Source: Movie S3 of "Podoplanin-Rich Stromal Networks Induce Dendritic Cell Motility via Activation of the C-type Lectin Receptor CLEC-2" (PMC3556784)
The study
The authors ask what the C-type lectin receptor CLEC-2 does in mouse dendritic cells (DCs), immune cells that travel from tissues to lymph nodes along stromal cells displaying podoplanin (PDPN), the ligand of CLEC-2.

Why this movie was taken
To look at the shape and behaviour of DCs with and without added CLEC-2 ligands, with no stromal cells present. DCs (wild-type, bone-marrow-derived, according to the matching figure) sit in a deformable 3D collagen/Matrigel gel. Images are greyscale transmitted light, with no fluorescent marker. Clips of different cells play one after another: untreated control first, then DCs given rhodocytin (a snake toxin that binds CLEC-2; 200 nM) and recombinant PDPN-Fc (0.04 µg/ml). Labels in the frames name the condition. Frames are 90 s apart within a clip; no clock is seen in the first and last frames. Scale bar 20 µm; it is drawn at different lengths in the first and last frames, so magnification differs between clips.

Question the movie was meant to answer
Does adding a CLEC-2 ligand change the shape or surface activity of DCs compared with untreated cells, and if so, how?

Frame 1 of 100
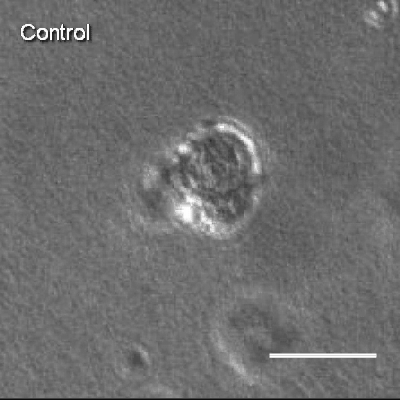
The dendritic cell (DC) here sits in a collagen/Matrigel gel without stromal cells, so the shape it takes without added CLEC-2 ligand is the baseline for the movie. A DC moves through tissue by balancing two actin systems. Rac-driven actin polymerisation pushes out thin protrusions, while RhoA-driven actomyosin tension in the cortex rounds the body and squeezes it forward. CLEC-2 could feed into that balance: in platelets, its clustering by podoplanin or rhodocytin signals through a single cytoplasmic tyrosine motif to Syk kinase [PMC3705285]. With stromal cells left out, the later clips ask whether receptor engagement alone is enough to reshape a DC.

This untreated cell is compact, with a body roughly 20 µm across and no long dendrites. One side has a smooth, convex edge, as expected where cortical tension holds the membrane taut. The opposite side is uneven, with small knobs and a faint, low-contrast extension reaching a few micrometres into the gel, probably a thin veil or a blunt protrusion partly out of focus. The cell therefore looks mildly polarised, but one still image cannot show whether that side is advancing, retracting or blebbing. Granular contents fill the body, probably vesicles and organelles; without a marker, the nucleus cannot be identified confidently. It is the only cell in focus, but a rounded, blurred object about 30 µm away is probably another cell, so it is not truly alone.

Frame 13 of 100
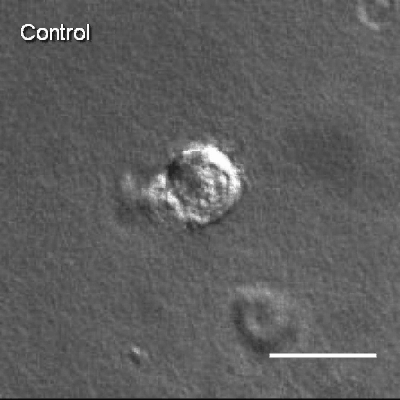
The untreated DC is actively probing the gel, but its protrusions do not last and it barely moves. Over about 18 minutes the body shifts by only a few micrometres. A knobby protrusion extends from the upper edge and is gone within 3-4.5 minutes. The uneven side seen at the start then sends out a lobed extension about 11 µm long, which is mostly withdrawn within 4.5 minutes. In the next 90 s the same side throws out a thinner, hooked arm about 12 µm long, and 90 s later only a short, blurred projection is left. That side is therefore the cell's most persistent protrusive site, though small spikes and ruffles also come and go elsewhere.

Actin polymerisation probably builds these protrusions locally, while cortical actomyosin tension pulls them back before they can anchor in the matrix. Their irregular lobes could also include pressure-driven blebs, which this contrast cannot separate from ruffles. The body looks rounder and narrower, about 15 µm across, consistent with contraction, although a focus change may contribute. Without added ligand, then, the baseline is a dynamic surface on a rounded cell, with no sustained dendrites.

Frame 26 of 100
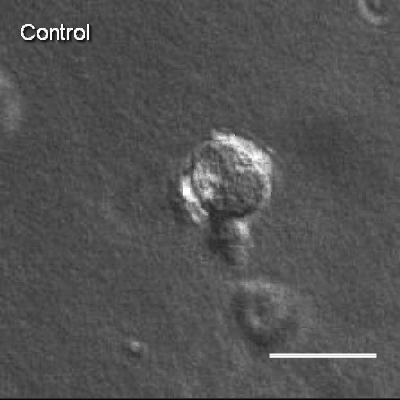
The untreated DC keeps protruding but does not hold one front. The extension on its originally uneven side disappears within 90 s, then regrows over about 3 minutes to a thin arm some 11 µm long, which is gone again 3 minutes later. A knobby protrusion then stands on roughly the opposite side of a narrowed body. Ragged ruffles next appear on both sides at once and give way within 90 s to a broad, rounded cell with a ruffled rim. After short spikes on the upper flank, a blunt, lobed extension about 11 µm long bursts out below within a single 90 s step, beside a crescent-shaped fold. It has already shortened to about 9 µm. No site, not even the originally uneven side, keeps its protrusions.

Probably, local Rac-driven actin assembly starts each protrusion, and cortical contraction retracts it before the cell commits to a direction. The newest lobe formed fast enough that pressure-driven blebbing could contribute. The body alternates between narrow and broad, suggesting fluctuating contraction, though focus drift may exaggerate this. It has moved only about 5 µm, so this activity is exploration with little net migration.

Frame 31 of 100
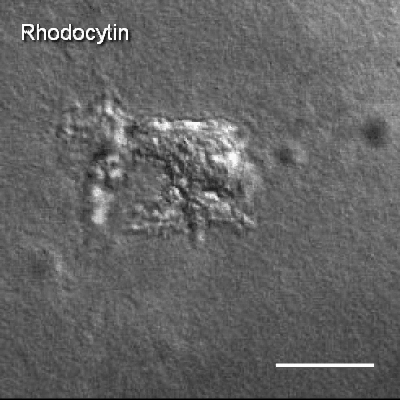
This is now a different DC, treated with rhodocytin, and it is spread widely into the gel. It spans roughly 40 µm by 30 µm including its extensions, against a control body of about 16 µm. Its outline is angular, with ragged projections at several corners and along its edges and no smooth, rounded rim. Rhodocytin clusters CLEC-2, so Syk signalling could be raising Rac-driven actin assembly, lowering RhoA-dependent cortical tension, or both; shape alone cannot separate these. The clip opens with the cell already spread, so the ligand's effect was not seen developing, and cell-to-cell variation remains possible.

Before the switch, the control DC had lost its lower lobe within 90 s while knobs appeared on the opposite side. It briefly became angular, then rounded up again within another 90 s, ending with a lobed extension about 10 µm long. The control can therefore leave the round state, but its cortex soon restores it, probably by contraction.

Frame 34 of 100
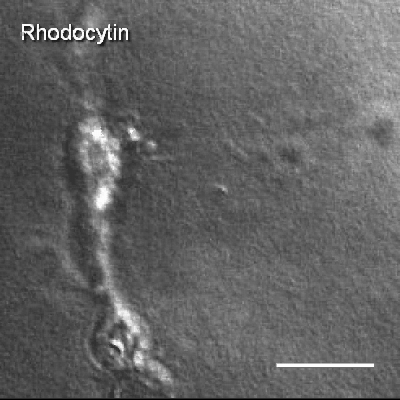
The rhodocytin-treated DC turns its broad spread into a few long arms that point in different directions, then drops one of them. Within 90 s it gathers into a body with a curved arm roughly 25-30 µm long ending in a ragged fan, so the spread form was only transient. A blurred, knob-tipped process also rises from the opposite side of the body and lengthens out of focus. A downward process then lengthens and splays into a branched tip, while the curved arm still persists. In the last 90 s that arm disappears, leaving small specks near the body and around its former tip, probably retraction remnants. The downward process now leads to a rounded, granular swelling, and the visible axis reaches nearly 60 µm.

The splayed tips suggest actin-driven protrusion, with reduced cortical tension letting the arms extend much further than the control's lobes. Contractility cannot be abolished, though, if an arm this long can be withdrawn so fast. The main body, an oval about 9 µm wide, stays where the arms meet, so the swelling is probably a broad protrusive tip filled with cytoplasm; a second cell coming into contact or into focus cannot be excluded.

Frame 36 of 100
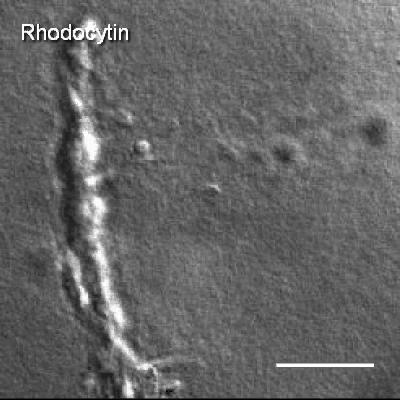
The rhodocytin-treated DC now stretches in two opposite directions and thins into a beaded cord at least 75 µm long that reaches the lower edge of the field. Its body narrows from about 8 to 4-5 µm while an upper arm becomes distinct within 90 s, though a blurred trace was already there, so part of that arm may have come into focus rather than grown. The lower end first shortens by several micrometres as its rounded swelling opens into a lacy, ruffled fan, then re-extends with a thin side branch and a second, roughly parallel process.

The swelling's opening into a fan supports its being a broad protrusive tip and makes a second cell less likely. Probably, actin assembly at both ends draws cytoplasm along the axis while low cortical tension lets the body deform. Remaining contractility could explain the brief shortening, but adhesion and traction on the gel could also stretch the cell.

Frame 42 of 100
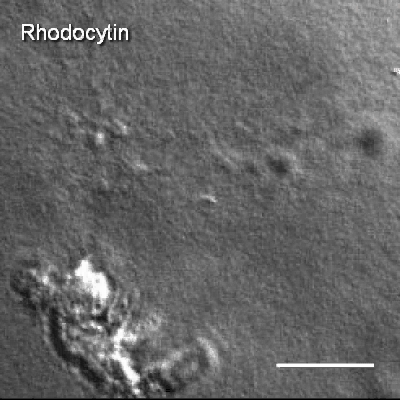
The rhodocytin-treated DC resolves its two-way stretch by withdrawing the upper arm and drawing its body toward the lower processes. For about 3 minutes it stays stretched while a ragged ruffle forms midway along it. The upper end then retracts nearly 50 µm within about 4.5 minutes, and the trailing part swells to a bulb 11-12 µm wide that shifts roughly 20 µm downward and slows beside the ruffled site. Specks remain along the vacated path, some of them present earlier.

Rear actomyosin contraction probably drives this withdrawal, helped by release of attachments and elastic recoil. Treated cells can therefore still contract strongly, so a uniform loss of tension looks unlikely; Rac-driven protrusion at the front with RhoA activity at the rear fits better. The bulb may carry the nucleus.

Protrusion continues meanwhile: the midway ruffle widens into a side fan, and a thin, curved veil opens near the lower process. Unlike the control, this cell rounds its body without losing its large extensions.

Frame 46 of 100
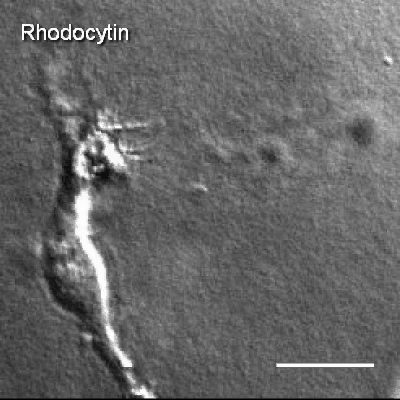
The rhodocytin-treated DC reverses, rebuilding a long protrusion along the path its upper arm vacated. Within 90 s the curved veil disappears and the side fan shrinks as the body narrows. A blurred process about 15 µm long then emerges from the upper end, a second forms roughly parallel to it, and by 6 minutes the upper extension reaches about 40 µm beyond the earlier bulb, fastest in the last 90 s. A ring-shaped ruffle with spikes up to about 7 µm long, probably filopodia or retraction fibres, now sits near its leading part.

Meanwhile the broad, ruffled lower part becomes a tapering tail behind a spindle-shaped swelling, suggesting that cytoplasm moved upward. Actin assembly probably drives the new front, while rear contraction or stretching smooths the flanks. The front–rear arrangement I proposed earlier was therefore short-lived, not a stable polarity. The DC may reuse a channel or adhesive remnants in the gel, but neither can be resolved here.

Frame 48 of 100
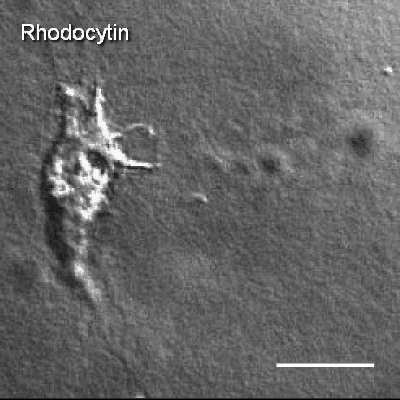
The rhodocytin-treated DC completes its reversal: its new front branches first, then its long tail withdraws toward it. In the first 90 s, the ring-shaped ruffle opens into a crown of lobed processes and the lower swelling smooths out while the tail still reaches the field edge. In the next 90 s, the main visible tail shortens by at least 20 µm and most of the cell's bulk gathers behind the crown in a ruffled mass about 13 µm wide. A faint line remains along the vacated path, probably a retraction fibre or a track in the gel.

Rear actomyosin contraction, release of attachments and elastic recoil could all drive so fast a withdrawal. Meanwhile, the fine side spikes give way to fewer, coarser branches up to about 9 µm long, which makes local actin-driven protrusion likelier than retraction fibres alone. The leading tip itself does not advance, so the cell gathers into its branched end rather than extending further.

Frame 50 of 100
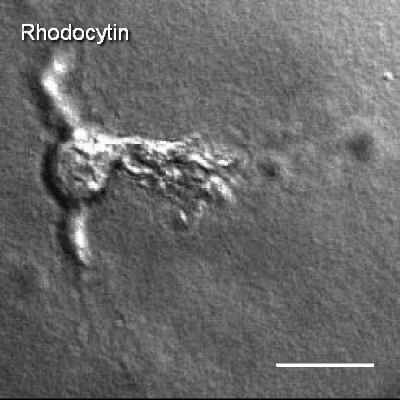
The rhodocytin-treated DC turns its side branches into a broad, veil-like front at roughly a right angle to its long axis. In the first 90 s, the branches lengthen by at least 10 µm, joined at their base by a looped web and frayed at the tips. In the next 90 s, the gaps between them fill in more than the outer edge advances, producing a folded fan about 25 µm long and up to 18 µm wide. Extension followed by filling-in suggests branched, probably Rac-driven, actin assembly, although part of the sheet may have come into focus.

Meanwhile the body rounds to about 12 µm, the visible tail shortens by several micrometres, and the upper crown gives way to one smooth, blurred arm. Cortical tension may therefore round the body while the fan spreads, suggesting local rather than cell-wide control. The "completed" reversal in my last note was premature: the strongest protrusion is now sideways, and the body has not yet followed it.

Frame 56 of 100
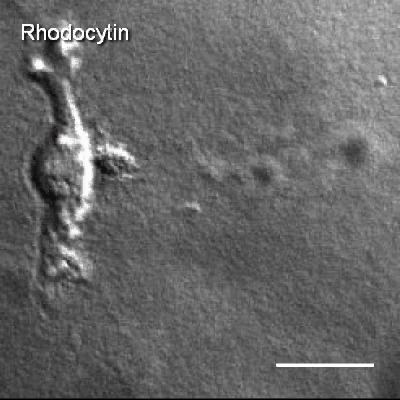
The rhodocytin-treated DC stakes its sideways front far into the gel, then abandons it for the old axis without the body ever following. Over 3 minutes the fan roughly doubles its reach to about 55 µm, fastest in the second 90 s, while the upper arm disappears. The fan's base then tightens into a smooth stalk ending in ruffled lobes, and the lower arm collapses to a stub. Branched processes regrow above and a thin one below while the stalk is still long. Only then does the side arm withdraw, by nearly 30 µm within 90 s and further in the next, leaving a knob about 8 µm long and faint traces in the gel.

This order suggests that protrusions compete for actin, membrane or cortical tension, although the lower and side arms briefly lengthened together. Actomyosin contraction probably drives the withdrawal, helped by loss of anchorage and elastic recoil. Rhodocytin exposure therefore accompanies long, vigorous protrusions, but not stable direction or net migration here.

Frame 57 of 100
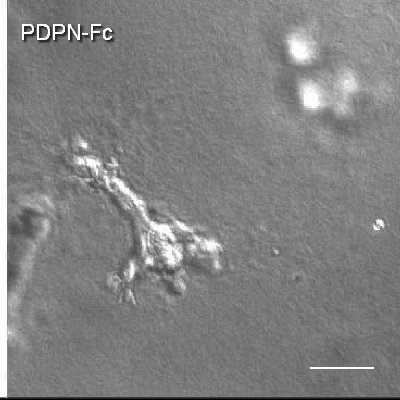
This is now a third DC, given PDPN-Fc, and it is already stretched and branched, so the natural CLEC-2 ligand accompanies the same kind of shape as the toxin. It spans about 60 µm, against a control body of about 16 µm. A stalk only 5-6 µm wide joins a ragged, spiky arm to a ruffled mass, probably the main body, which splits into a broad lobe, a blunt knob and a thin branch with a forked tip.

Two unrelated ligands that share CLEC-2 make a toxin-specific effect less likely. PDPN-Fc is probably dimeric and could cluster the receptor, although its Fc part might also engage Fc receptors, and no Fc-only control is shown. Many fine branches along a narrow body fit Rac-driven actin assembly with low cortical tension, but one frame cannot show which arms are growing. A blurred, elongated neighbour, probably another DC, suggests this shape is not unique, while rounded, out-of-focus objects nearby cannot be identified.

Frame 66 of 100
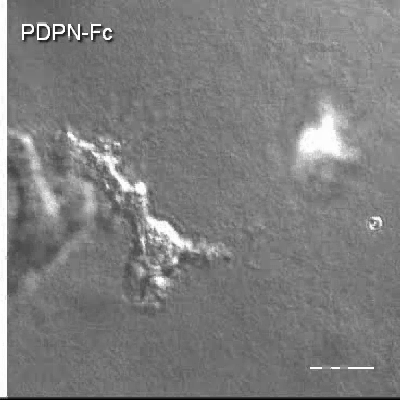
The PDPN-Fc-treated DC throws out one very long arm and takes it back, while its body stays anchored within a few micrometres. The broad lobe beside the body lengthens by about 20 µm in 3 minutes and another 20 µm in the next 90 s, thinning to a smooth stalk. It pauses with a knobbed tip, reaches about 60 µm by 9 minutes, then withdraws nearly 50 µm in 4.5 minutes to a ruffled stub.

Actin assembly probably drives the extension, while actomyosin contraction, detachment and elastic recoil could all drive the withdrawal. As this arm surges, the opposite arm briefly shortens and the lower branch dwindles. The opposite arm regrows before the withdrawal, and a ruffled lower lobe fills out as it finishes, so competition is at most partial. Like the rhodocytin-treated cell, this DC can contract strongly without rounding up.

The blurred objects I could not identify link into a branched chain, then gather into one mass, so they are probably another active DC.

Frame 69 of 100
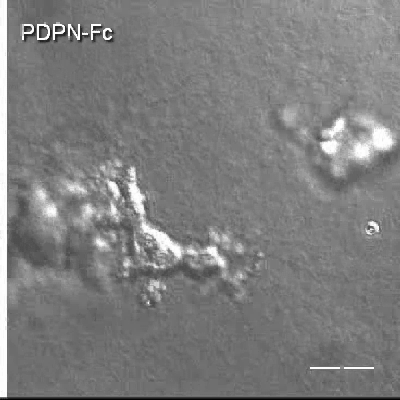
The PDPN-Fc-treated DC rebuilds an arm on the side where it has just withdrawn one, while its other protrusions shrink. The old stub first shortens by several micrometres, leaving specks ahead of it. In the next 90 s a stalk with an oblique branch reaches about 20 µm beyond the shortened tip, then its end splits into a crown of knobby lobes. Fast extension followed by branching fits local actin assembly, perhaps along a path or adhesive remnants left in the gel, though blebs could contribute.

Meanwhile the opposite arm shortens by roughly 15 µm and the lower lobe empties, leaving a knobby cluster with no clear link to the body. The body's underside turns smooth and convex as the new arm surges, so cortical tension probably acts locally beside protrusion, and the limited competition I noted earlier looks stronger here.

The compact neighbour opens into several lobes, supporting its identity as an active DC. The other neighbour extends a lumpy process toward this cell, but focus prevents confirming contact.

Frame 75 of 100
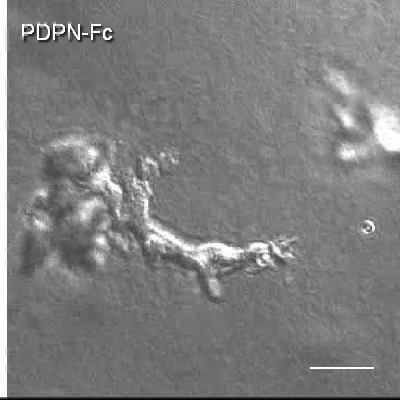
The PDPN-Fc-treated DC tightens briefly, then spreads, and finally stretches again at both ends. In the first 90 s the body becomes a smooth teardrop and the arm's crown gathers into a round swelling beyond a thin neck. That swelling then sends branches to either side, the lower one about 15 µm long, but both soon shorten. Over the next few minutes a lacy ruffle spreads under the body and arm while the opposite arm shortens. In the last 90 s the ruffle disappears, the body thins to a smooth stalk, the leading arm gains about 15 µm with a frayed tip, and the opposite arm regrows with a new side branch.

Local contraction probably gives the rounding, and renewed actin assembly the branching. Because both ends extend together, simple competition between opposite arms looks weaker than I suggested; membrane and actin may instead be redistributed from the side ruffle. The neighbour now lies against the regrowing arm, but contact remains unresolved.

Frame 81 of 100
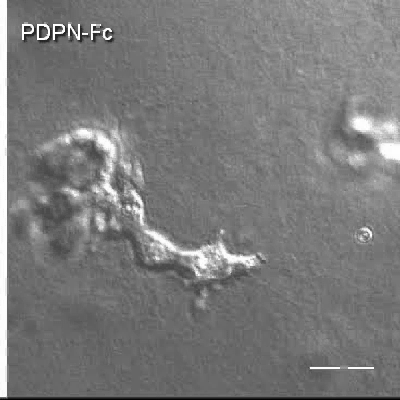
The PDPN-Fc-treated DC sends its leading arm round a bend, then withdraws it into the body, which again stays in place. The frayed tip first shortens by several micrometres, while the opposite arm's new side branch shrinks to a small knob and the lower branch spreads into a lacy cluster. Within 90 s the leading arm extends about 15 µm further, curving smoothly downward. It keeps that shape for another 90 s, then loses over 20 µm in the next. As it withdraws, a granular swelling about 10 µm wide forms midway along the cell, probably taking up returning cytoplasm, and the lower branch dwindles to beads.

Actin assembly probably drives the surge, and contraction, detachment or elastic recoil the withdrawal. The opposite arm regrows as ruffled strands only during and after the withdrawal, so competition between ends looks more plausible again than in my last note.

For several minutes the opposite arm and the neighbour form one nearly continuous edge, making contact likelier, though overlap could look the same. The other neighbour also extends and gathers in processes.

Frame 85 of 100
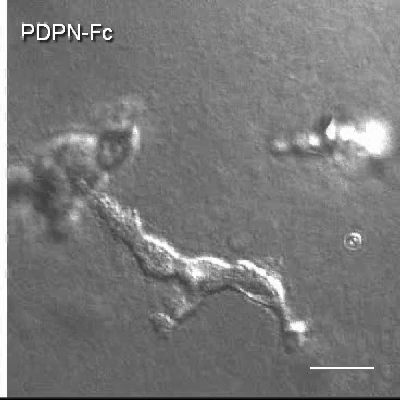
The PDPN-Fc-treated DC re-extends the arm it had just withdrawn, and again bends it downward. In the first 90 s the blunt end opens into a lobed ruffle reaching about 12 µm further, while the midway swelling slims, supporting my idea that it stored returning cytoplasm. The ruffle stays nearly in place for 90 s, then gives way to a downward process about 17 µm long, which soon narrows behind a compact knob. This is probably broad actin-driven probing followed by growth in one direction, perhaps along a path left in the gel.

The opposite arm's granular ruffles smooth into a taper as the front turns, yet the lower branch briefly shortens and regrows to about 15 µm, so competition is selective at most. The body stays anchored.

The left-hand neighbour breaks the shared edge and swells elsewhere, so any contact was brief or limited to the arm's tip. The other neighbour extends a smooth, curved process, then draws it back about 15 µm into beads, showing similar behaviour in a second treated cell.

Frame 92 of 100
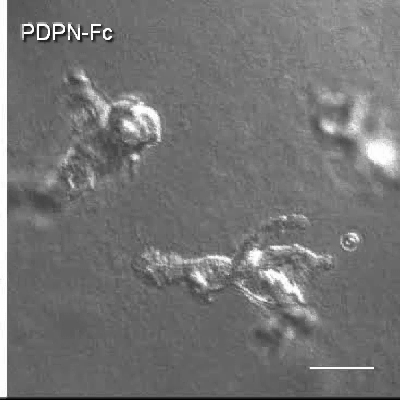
The PDPN-Fc-treated DC drops its single bent front for a many-armed fan, then pulls in its opposite arm. Within 3 minutes the bend forks into an upward and a downward branch. These narrow to a thick lump with one thin, spiky process 3 minutes later, then several processes burst out over the next 90 s. The fan now spans about 40 µm, so the directed growth in my last note was only temporary.

The opposite arm holds its length until the fan erupts, then withdraws roughly 25 µm in two main steps to a ruffled stub, while the lower branch shrinks to a knob. This timing suggests that cytoplasm and membrane are transferred to the fan, with actin assembly at one end and contraction, detachment or recoil at the other. The middle of the cell stays put, so this is still reshaping rather than migration.

The withdrawing arm opens a clear gap from the left-hand neighbour, so any contact was releasable. Both neighbours also extend lobes or arms, and one process of about 15 µm comes and goes within minutes.

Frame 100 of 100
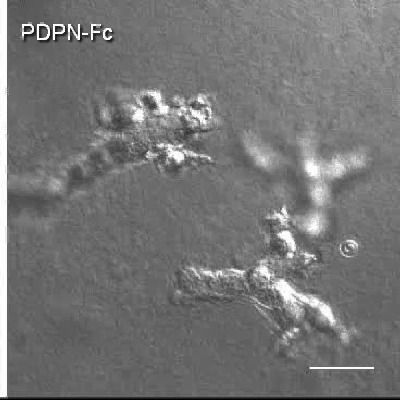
The PDPN-Fc-treated DC remodels its fan into separate arms while its trailing part follows slowly behind. Within about 4.5 minutes the upper arched process is gone and a ruffled web fills the gap between the arms. The web then breaks up, and a new upward branch reaches about 15 µm before thickening into a knobby crown. Below, the blurred lobes give way to two long processes. The old opposite arm, now a stubby granular mass that probably holds the main body, puts out only brief lobes, and its free end draws about 14 µm toward the fan. The narrow waist at the fan's base moves about 5 µm the same way, so the rear shortens by 8-9 µm and the whole cell creeps forward a little. Local actin assembly probably alternates between sheets and branches at the front, while contraction, detachment or recoil brings up the rear.

Both neighbours are equally active. The left one turns from a smooth bulb into two ragged arms. The right one becomes star-shaped, shifts roughly 20 µm, mostly in the later half, and brings a process beside the new crown, though focus prevents confirming contact.

Every ligand-treated DC seen is thus far more branched than the untreated one, consistent with CLEC-2 engagement promoting protrusion without abolishing contraction. The single control and missing Fc-only condition limit that inference.

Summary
A DC's shape reflects actin-driven protrusion working against actomyosin tension in its cortex. The untreated DC (frames 1–30, about 44 min) stayed compact, its body 15–20 µm across and its longest span about 20–32 µm. Its lobes and thin arms, up to about 12 µm long, appeared at changing sites and were withdrawn within minutes.

The rhodocytin-treated DC (frames 31–56, about 38 min) was already spread when its clip began. Within about 7 min it stretched into a cord at least 75 µm long. It withdrew its upper arm by about 15 min, reversed by about 25 min, and built a sideways fan at 28 min that became a 55 µm arm, lost by the end.

The PDPN-Fc-treated DC (frames 57–100, about 65 min) extended a 60 µm arm by about 9 min, when it spanned over 100 µm, and withdrew it by 14 min. It then regrew and bent a new arm. From about 50 min it formed a many-armed fan while its opposite arm shrank and its rear was drawn toward the fan.

Probably, CLEC-2 signalling favours protrusion and a deformable cortex, while contraction still withdraws arms.

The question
Partly. Both ligand-treated DCs were longer, more branched and more protrusive than the untreated one. The control was rounded with short-lived lobes (frames 1, 13, 26). The rhodocytin cell formed a long cord and a broad fan (frames 36, 50), and the PDPN-Fc cell stayed branched throughout (frames 57, 75, 100), with active neighbours. All three cells were dynamic, so the difference lies in the reach and branching of protrusions more than in whether they form. Even the long arms were usually withdrawn within minutes.

The shape difference is clear, but the cause is not settled. There is one control cell in focus, no Fc-only or CLEC-2-deficient condition, and no before-and-after view of one cell. Without markers, Rac and RhoA activity remain inferred.

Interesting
First, long arms brought little net migration for most of the time. Allowing for drift of the gel, the PDPN-Fc cell's body stayed within about 5 µm for its first 50 min, although its arms reached 60 µm. In the last 15 min (frames 90–100) its rear tip moved nearly 30 µm and the cell's centre about 18 µm toward the fan. The rhodocytin cell's bulk moved about 20 µm one way and back. Ligand in solution may promote protrusion without giving lasting direction. Moderately sure. Test: track many cells with surface-bound PDPN or a CCL21 gradient.

Second, the rhodocytin cell withdrew nearly 30 µm of arm within 90 s (frames 54–55). Contractility may be lowered locally rather than lost. Confident of the withdrawal, unsure of its cause. Test: image RhoA and myosin reporters, inhibit ROCK or myosin, and cut arms by laser to measure recoil.

Third, new arms often regrew where old ones had withdrawn, past specks left behind (frames 42–46, 66–69). DCs may reuse gel channels or adhesive remnants. Low to moderate confidence, because the cell's own polarity could explain it, and specks also lay ahead of the PDPN-Fc cell before its first long arm grew (frame 57). Test: image collagen by reflection together with a membrane dye, and compare regrowth sites with chance.

